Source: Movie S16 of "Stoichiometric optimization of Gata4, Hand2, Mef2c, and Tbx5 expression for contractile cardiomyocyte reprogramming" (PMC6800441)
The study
The authors use retroviruses to make mouse embryonic fibroblasts express heart transcription factors, aiming to turn them into cardiomyocyte-like cells. They compare vectors that give different relative protein levels of Gata4 (G), Hand2 (H), Mef2c (M) and Tbx5 (T), and test how this affects the cells' structure and function.

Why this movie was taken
It belongs to a set comparing three conditions: M-G-T plus a separate Hand2 vector, the single vector M-G-T-H, and M-G-T alone. This one is M-G-T-H (all four factors from one vector, in that order), in wild-type fibroblasts at day 18 after transduction, kept in induction medium with two TGF-beta inhibitors. Single panel, live cells, 20X objective. The image is greyscale transmitted light (it looks like phase contrast; the mode is not stated), with no fluorescent marker. There is no printed clock or scale bar; frame interval and playback speed are not given. Many of the 347 frames are repeats (about 45 distinct).

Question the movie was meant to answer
Do any cells in this field move over the recording, and if so where, how, and with what timing?

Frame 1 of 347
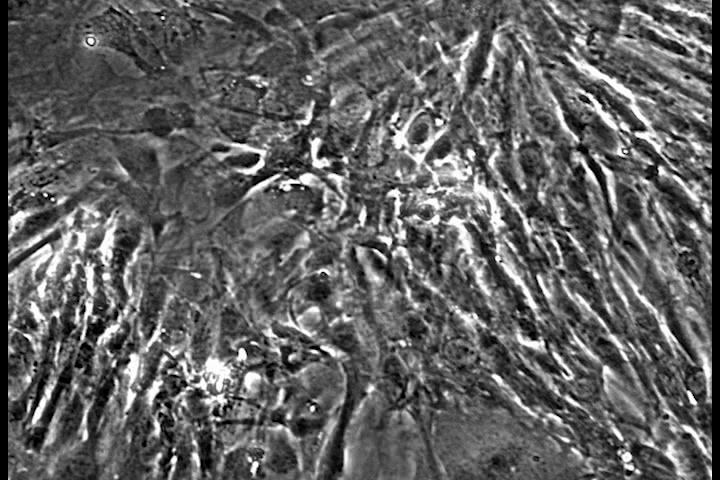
These are mouse embryonic fibroblasts 18 days after one retrovirus gave them Mef2c, Gata4, Tbx5 and Hand2, with two inhibitors blocking TGF-beta signalling, which otherwise favours a contractile, matrix-making myofibroblast fate. In a working cardiomyocyte, an action potential admits calcium, the sarcoplasmic reticulum releases more, and troponin lets myosin pull on actin in sarcomeres; calcium is then pumped away and the cell relaxes. A reprogrammed cell would need all of that machinery to beat, so rhythmic shortening is a stringent functional test, and the balance of the four proteins probably influences how many cells pass it.

The culture is now a confluent, uneven sheet. Long spindle cells lie in parallel, overlapping bundles that fan out on one side and form a second tract on the opposite side, while broad, thin cells spread between and around them. Where these meet, cells pile up around rounded, refractile bodies, perhaps dying cells or debris. Some nuclei with nucleoli are visible. Alignment alone does not identify cardiac cells, since dense fibroblasts also align, and no sarcomeres can be confirmed without a marker. One still frame cannot show beating; the test is whether cells shorten and return repeatedly, dragging their neighbours, rather than crawl or drift.

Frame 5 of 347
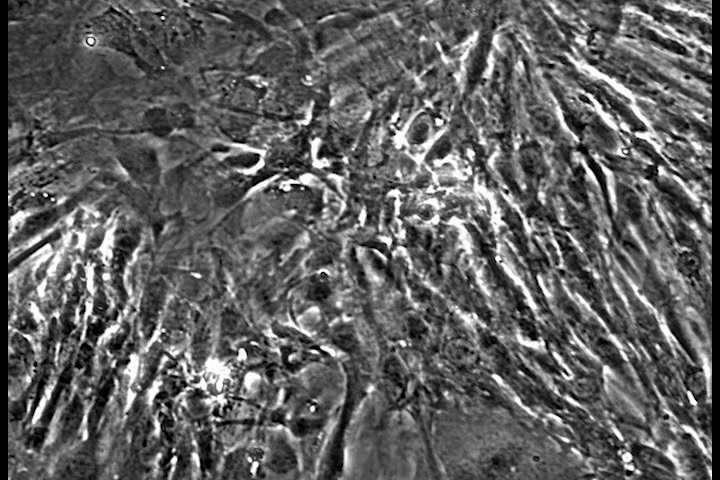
Some cells are already changing position slightly, though two views cannot yet show a beat. Where the broad cell with fine parallel ridges meets the cell next to it, the edges that were drawn together begin to ease apart, as a cell does when calcium is cleared and myosin lets go. In the fan, spindle cells a little below the point where the bundles converge slide a short way along their own axis. The broad, thin cells stay fixed, so this is local and not a drift of the whole field.

The movements are tiny because cells in a confluent sheet pull against stiff neighbours and matrix. The dark piled-up cell between two refractile edges keeps its length, so not all cells are in the same phase. Direction alone does not separate active relaxation from a passive tug; each place needs to move again and return before it counts as beating.

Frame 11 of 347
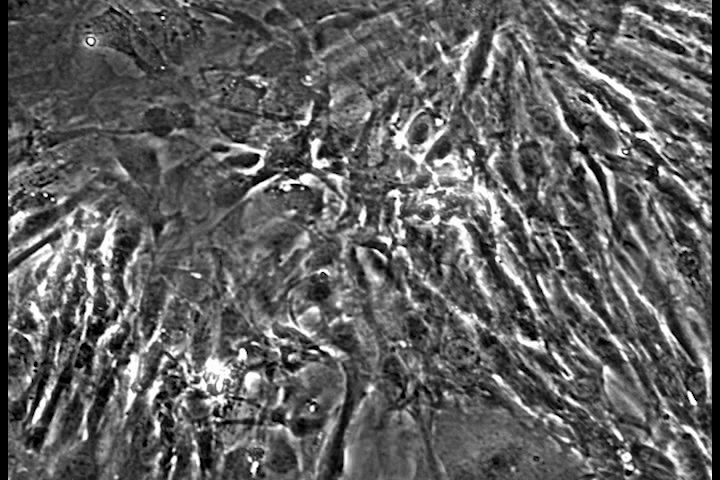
Several cells are moving along their own axes, each on a different course. The edges beside the ridged broad cell finish springing back. Spindle cells at the lower end of the fan, which had slid outward, reverse by the end of the interval. A cell beside the brightest refractile cluster starts to draw inward from its surroundings, and spindle cells in the opposite tract shift lengthwise. The dark piled-up cell has only begun to shorten, barely beyond the variation seen in still cells.

The teardrop-shaped cell at the junction and the broad cells stay put, so these are local pulls. Movement that reverses within a few frames fits brief myosin shortening and release, and is unlike crawling, in which a cell would end up somewhere new. Their different phases suggest that the cells are not driven together, although neighbours may tug one another. Transmitted light does not show whether calcium is cycling in them.

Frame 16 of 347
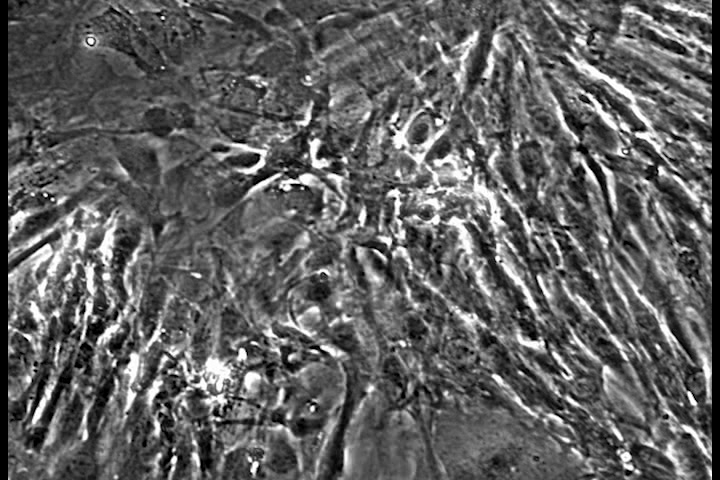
The dark piled-up cell shortens. Its two ends move toward each other by about 3 to 4% of the distance between them, and by the end of the interval the cell has begun to lengthen again. Opposed movement of both ends is what contraction inside the cell would produce; a tug from one neighbour would carry both ends the same way. Spindle cells at the lower end of the fan are pulled up their tract at nearly the same time, while the cell beside the brightest refractile cluster contracts and then lets go.

The fine lines that cross these cells partway through are a mixture of two successive images, so they appear where cells differ between the two moments. The teardrop-shaped cell, the ring-like cell and the broad cells do not move and stay clean. The pull therefore fades within a short distance, as expected if stiff neighbours and matrix bear it. The speed fits activation of myosin by calcium, but calcium and sarcomeres are not visible here.

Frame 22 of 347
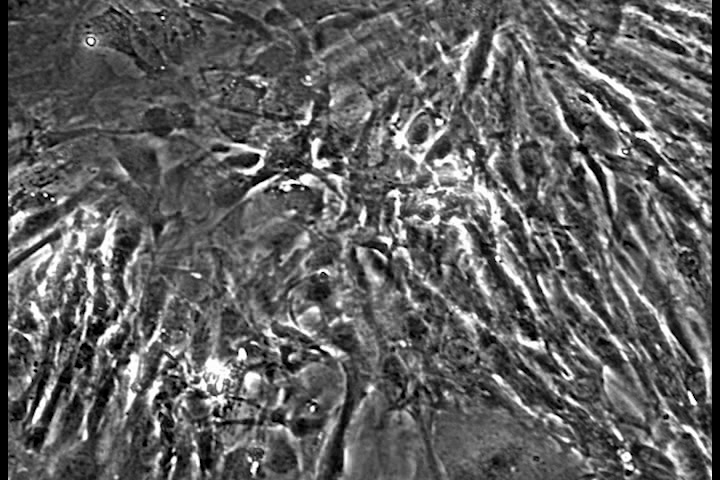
The dark piled-up cell relaxes, its ends moving back to their starting separation by the middle of the interval. Spindle cells at the lower end of the fan also slide back, more slowly. This return is the other half of the twitch: once cross-bridges detach, the stretched neighbours, matrix and the cell's own elastic parts restore its length, leaving no net displacement.

Meanwhile the upper part of the opposite tract shifts one way and then the other by the end, and cells below the rounded body in the piled-up cluster start to move. Different groups are thus starting while others recover, which argues against one shared drive. The teardrop-shaped cell, the ring-like cell and the broad cells keep their places. No line break-up crosses the cells here, so this movement is seen in whole images and does not depend on mixed ones. No cell crawls.

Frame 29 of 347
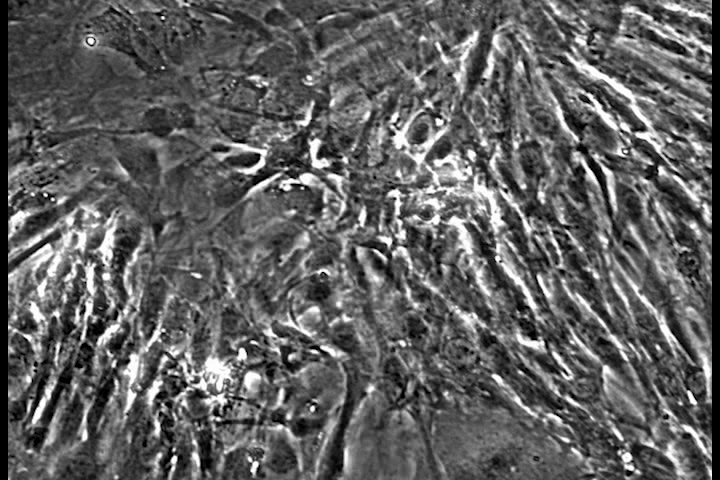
Several groups of cells contract in this interval. Spindle cells near the fan's convergence point are pulled down the tract, and the strip just below them is compressed along the tract by about 5 to 6%; this starts before the dark piled-up cell moves. The edges where the ridged broad cell meets its neighbour also draw together. The dark cell is still at full length midway, then shortens by about 4% at the end. The upper opposite tract moves and begins to return.

These episodes overlap but start at different times, so they look like separate cells or small groups beating on their own schedules, with overlap by chance or some local coupling. Compression beside a displaced edge is expected when cells shorten against an anchored base. The line break-up near the end mixes two images and marks the cells that differ between them; the teardrop-shaped cell and the broad cells are still. The movement fits cardiomyocyte-like contraction, though this image cannot identify the cells by their proteins.

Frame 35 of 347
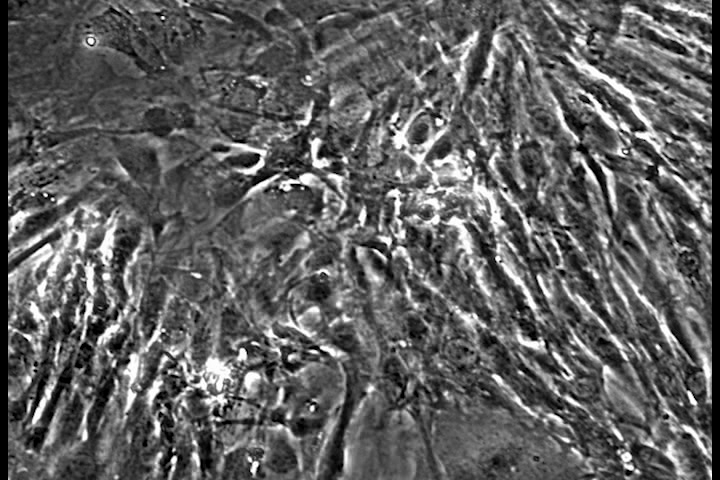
The dark piled-up cell relaxes at once, regaining nearly all its length by the next distinct view, while the spindle cells near the fan's convergence point stay pulled. The same field therefore holds a brief twitch and a longer contraction. Slow calcium removal or slow relaxation of the filaments could prolong the second, and so could several cells shortening in turn within the bundle; this view cannot choose between them.

The edges beside the ridged broad cell spring back by the end, and the cell beside the brightest refractile cluster shortens by about 2 to 3%. Spindle cells at the lower end of the fan start back up their tract. Contraction in one place while another relaxes weighs against a single wave keeping the sheet in step. The teardrop-shaped cell and the broad cells hold their positions, so the force is absorbed close to where it arises. No cell crawls.

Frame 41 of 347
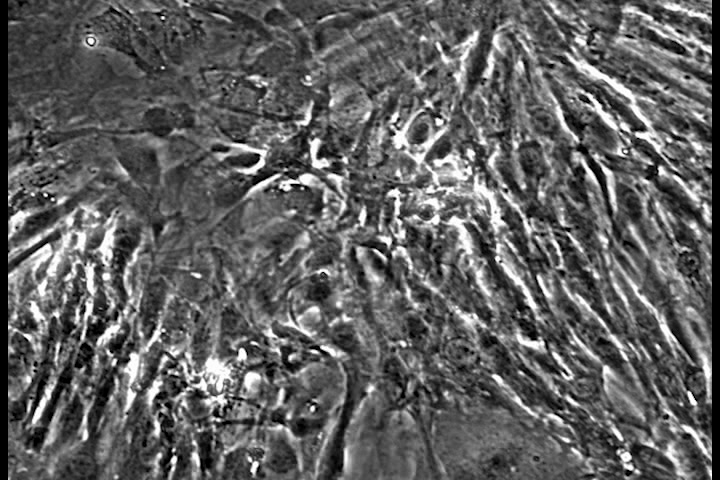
The dark piled-up cell shortens again by about 3% and regains most of its length by the end of the interval. This comes about eight frames after its last shortening, where the earlier gap was about fifteen, so it repeats but not regularly. Unequal gaps could come from an unstable spontaneous pacemaker or from triggers reaching it from neighbours.

The spindle cells near the fan's convergence point let go and return to rest. As they do, spindle cells farther down the same tract are pulled along it, and those at its lower end move up it. The successive activity could be one group triggering the next, or just independent rhythms crossing; one pass cannot tell. The rounded body in the piled-up cluster moves only slightly, and the teardrop-shaped cell stays nearly fixed. The twitching cells recover their positions, as elastic recoil predicts, and none crawls.

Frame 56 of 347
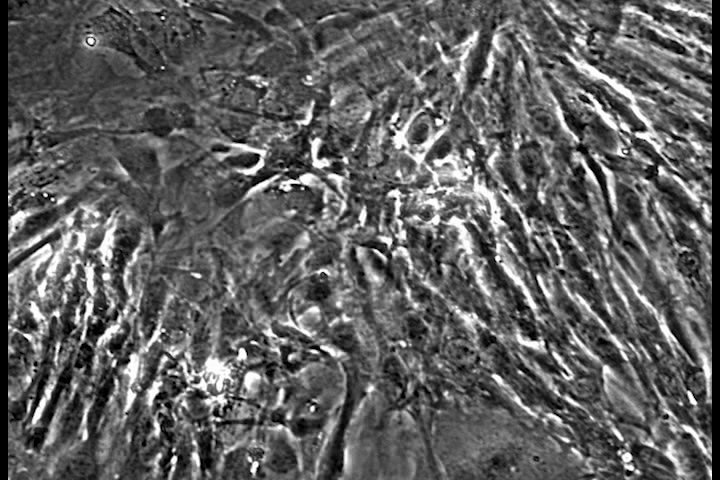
The contracting cells repeat their cycles out of step. The dark piled-up cell shortens once more by about 3% a few frames into the interval, then relaxes and rests for the remainder. The mid-tract spindle cells release slowly, returning only after the dark cell has already twitched and recovered. Those at the lower end of the fan slide back outward, and toward the end the edges beside the ridged broad cell draw together again by about 4%.

The cell beside the brightest refractile cluster also shortens and starts to recover. Cells with different durations and repeat times are most simply explained by several spontaneous rhythms in a sheet that is poorly coupled as a whole, though coupling within a bundle remains possible. Early on, fine lines cross the moving cells where two successive images are mixed, and stationary cells stay clean. The teardrop-shaped cell and the broad cells hold still throughout, so each contraction deforms only its surroundings. No cell crawls.

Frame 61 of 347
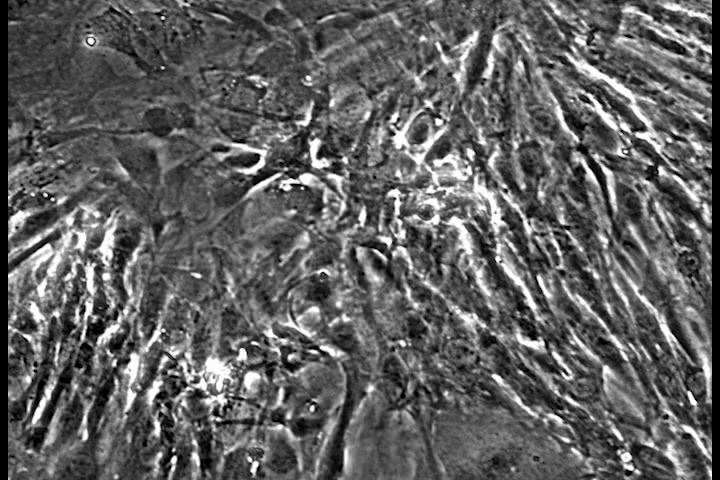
The dark piled-up cell shortens again, by about 2 to 3%, and is still short at the end of the interval. The edges beside the ridged broad cell do the opposite and ease back to rest, so two places a short distance apart are in opposite phases. Cells below the rounded body in the piled-up cluster also return, while the cell beside the brightest refractile cluster shortens.

Close neighbours that contract and relax in opposition argue that no electrical signal is firing this part of the sheet as one unit. Some linkage could still let one cell stretch another. The fine lines mix one image from before the dark cell's twitch with one during it, which is why they cross this cell. Such lines follow the even spacing of video conversion and give no beat rate; the cell's own length does record a repeated twitch. The teardrop-shaped cell, the round nucleus and the broad cells move little, and no cell crawls.

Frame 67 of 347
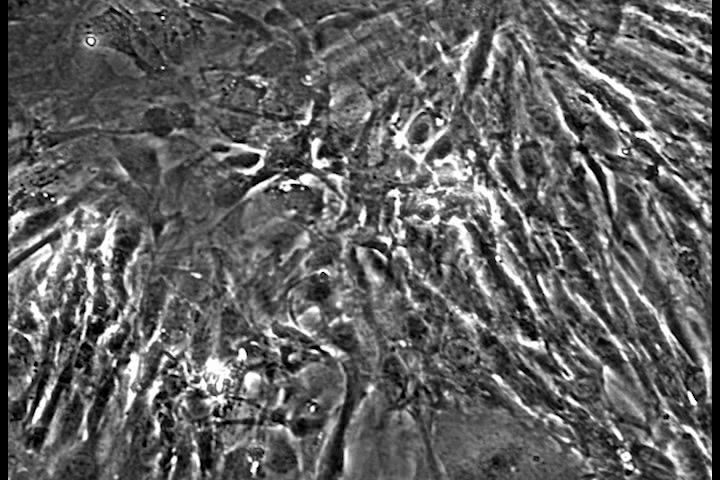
The spindle cells near the fan's convergence point contract a second time. They are pulled down the tract from rest, and the strip just below is compressed by about 6% by the end. This begins close to forty frames after their first contraction began, a much longer gap than between the dark piled-up cell's twitches. That dark cell meanwhile relaxes back to full length, so the two are clearly out of step.

Spindle cells farther down the tract and the upper cells of the opposite tract are also pulled as the fan contracts. The opposite tract moved near the fan's first contraction too, which could mean coupling, a shared pull or rhythms of similar length. The lower end of the fan is drawn up its tract. The teardrop-shaped cell and the round nucleus move little, so force does not spread evenly. Whole, unmixed images carry these movements, and their return remains to be seen. No cell crawls.

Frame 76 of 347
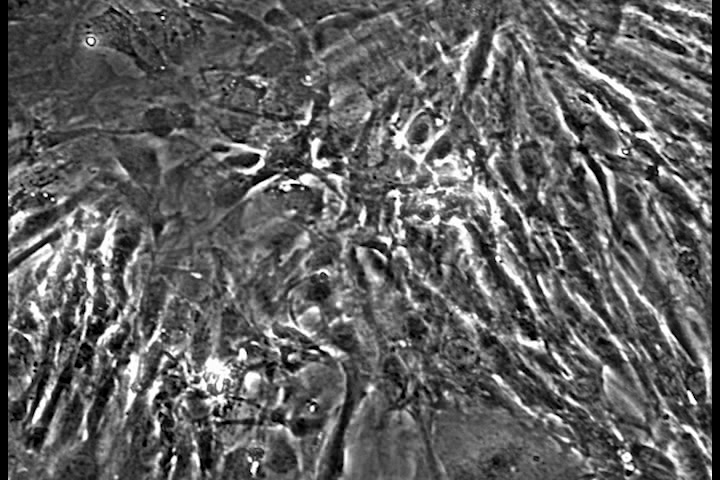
The upper fan cells reach their strongest pull and begin to let go, while the dark piled-up cell twitches and recovers within that single contraction. The fan's compressed strip peaks at about 7% and has mostly recovered by the end. The dark cell shortens by about 3 to 4%, then is back at full length. A short twitch nested inside a longer one shows that these cells do not share one cycle.

Slower shortening in the fan could reflect several cells acting in sequence, slower calcium clearance, or a heavier load from the bundle; without a calcium reporter these stay guesses. The mid-tract cells follow with their own pull and are only partly released, and the cell beside the brightest refractile cluster shortens at the end. The fine lines again mix two successive images and give no rate. The ring-like cell, the teardrop-shaped cell and the round nucleus stay nearly in place, and no cell crawls.

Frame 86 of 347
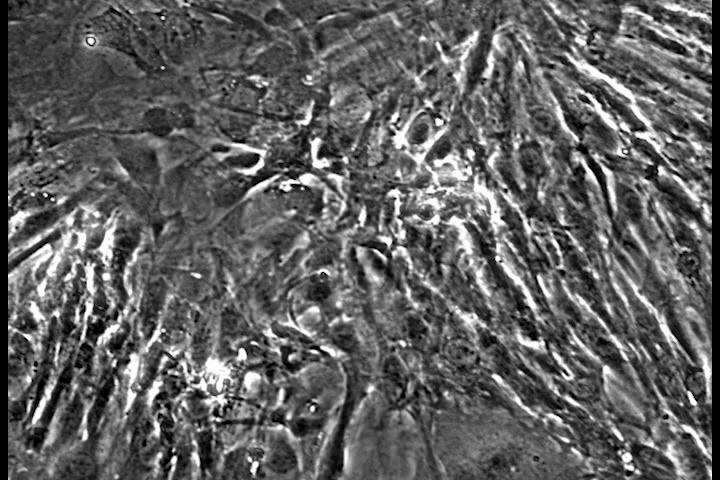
The fan relaxes. Its upper cells return to their resting places, the mid-tract cells follow, and those at the lower end slide outward again. The dark piled-up cell stays at full length, a pause between its twitches. Other cells are still active: the cell beside the brightest refractile cluster shortens and releases, spindle cells low in the opposite tract are pulled and return, and the edges beside the ridged broad cell start to draw together once more at the end.

The broad, thin cell bordering that opposite tract is a useful strain gauge, because fine lines fan across it from the tract's edge, probably actin bundles or surface folds. It stays still while the spindle cells beside it move. The pull is therefore contained within the tract, perhaps because the broad cell is firmly attached to the dish or only loosely joined to its neighbours. Its stillness shows how local the contractions are, and does not mean the tract is at rest. No cell crawls.

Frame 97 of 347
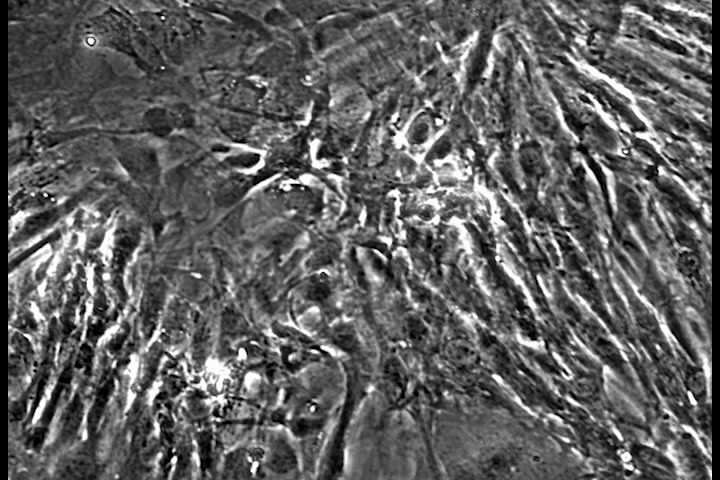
The dark piled-up cell shortens by about 3% early in the interval, relaxes, and starts a weaker shortening at the end. Its two ends approach and then separate, so this is contraction within the cell, not a tug that shifts it bodily. The gap before the first of these is longer than that between the two, so its rhythm is irregular.

The edges beside the ridged broad cell, drawn together at the start, ease back as the dark cell shortens. Spindle cells at the lower end of the fan are pulled up their tract and partly recover, while mid-tract cells and those low in the opposite tract are pulled near the end. Each keeps its own phase. Fine lines across the dark cell mark a mixed image taken as its twitch began. The ring-like cell and the teardrop-shaped cell move little. Repeated shortening with full return is strong evidence of beating, but does not show sarcomeres or prove cardiac identity. No cell crawls.

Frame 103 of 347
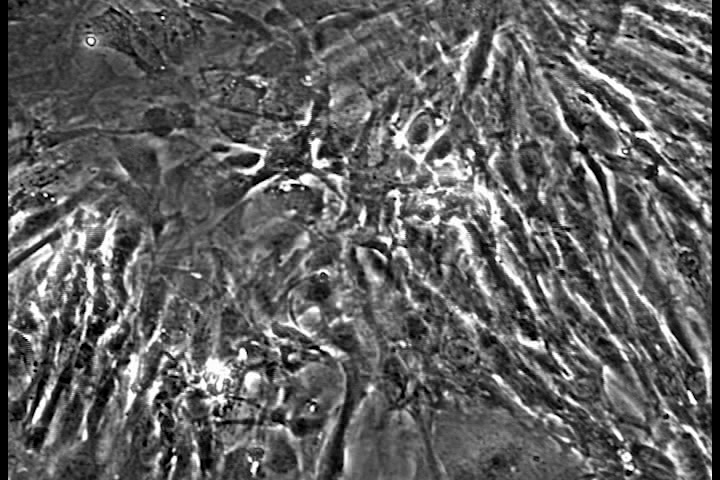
The mid-tract spindle cells are pulled farther along the fan, while spindle cells low in the opposite tract let go. The dark piled-up cell remains partly short, a weaker contraction than its earlier twitches. A smaller shortening could mean less calcium released after a brief rest, or a peak that fell between two images; the sparse sampling cannot decide.

The lower end of the fan returns toward rest, and the cell beside the brightest refractile cluster begins to shorten. The phases again differ between neighbouring groups. Fine lines at the end cross the cells that differ between two successive images: the mid-tract spindle cells and upper parts of the opposite tract. The ring-like cell, the teardrop-shaped cell and the round nucleus stay clean because they hardly move. The lines locate movement but do not time it. No cell crawls.

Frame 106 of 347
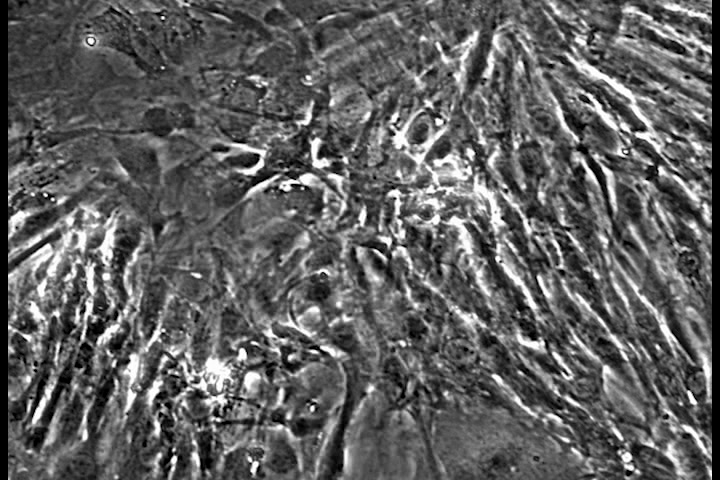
The dark piled-up cell is back at full length, while the mid-tract spindle cells stay pulled and the upper cells of the opposite tract shift along a new contraction. The upper fan cells remain at rest this time. They had moved together with that opposite tract twice before, so the tract can move without them, which weakens the case for coupling and favours separate rhythms that happened to coincide.

The cell beside the brightest refractile cluster is releasing. The lines present at the start disappear because the second of the two mixed images is now shown alone; their clearing is not itself recoil. Recoil is shown by the dark cell regaining its length. The ring-like cell, the teardrop-shaped cell and the round nucleus keep close to their places. Each contraction is small because stiff neighbours, matrix or incomplete sarcomeres limit it, and no cell crawls.

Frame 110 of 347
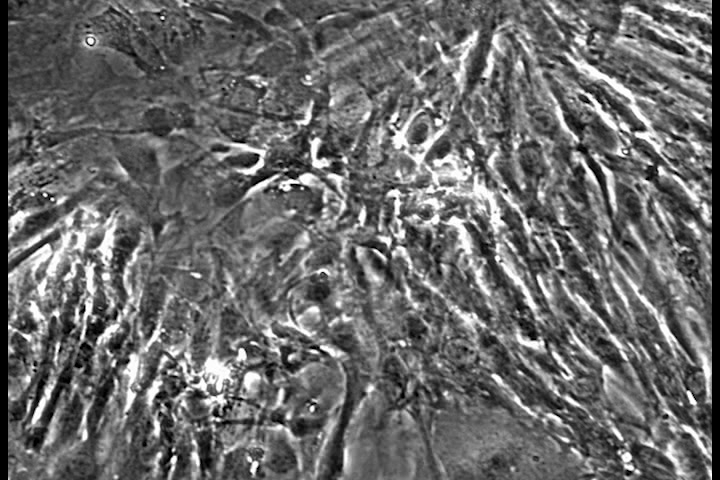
The upper cells of the opposite tract fall back toward rest and the mid-tract spindle cells partly release, while the dark piled-up cell stays at full length. The whole field also brightens by about a tenth and shifts very slightly, stationary cells included, so only movement relative to those cells can be read as biology, and with less confidence than before.

The thin, wedge-shaped cell lodged among the spindle cells low in the fan stays close to its place although its neighbours slide in each cycle. Its border probably slips past them or is held by its own attachments to the dish, so force is not passed to every cell that touches a contracting one. Relaxation in two groups while the dark cell rests fits local cycles with separate timing. No cell crawls.

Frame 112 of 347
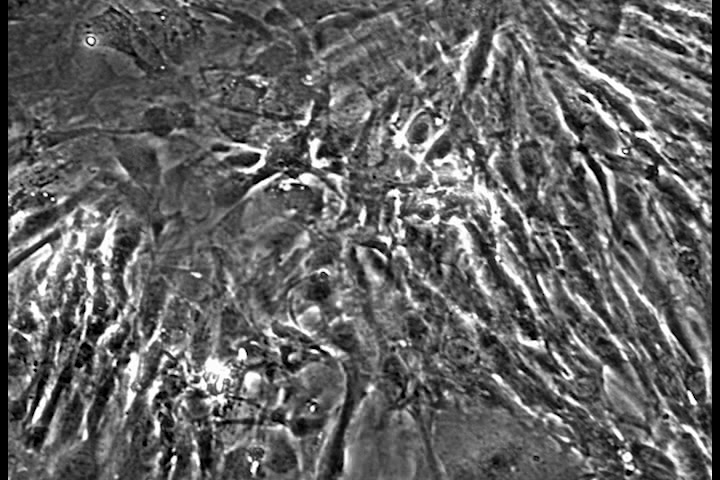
The dark piled-up cell shortens again, its ends drawing together by about 3 to 4% between one image and the next. The distance is measured within the cell, so the slight shift and dimming of the whole field at the same moment cannot produce it. So fast a change fits a triggered rise in calcium acting on filaments already organised enough to pull, although neither can be seen.

The gaps between spindle cells below the rounded body look slightly reshaped, but they move about as far as the stationary cells do, so they give no clear sign of a local pull. The mid-tract cells continue to release. The teardrop-shaped cell and the round nucleus keep their places relative to other still cells. One cell contracts while another group relaxes, as in a sheet of partly independent beating cells. No cell crawls.

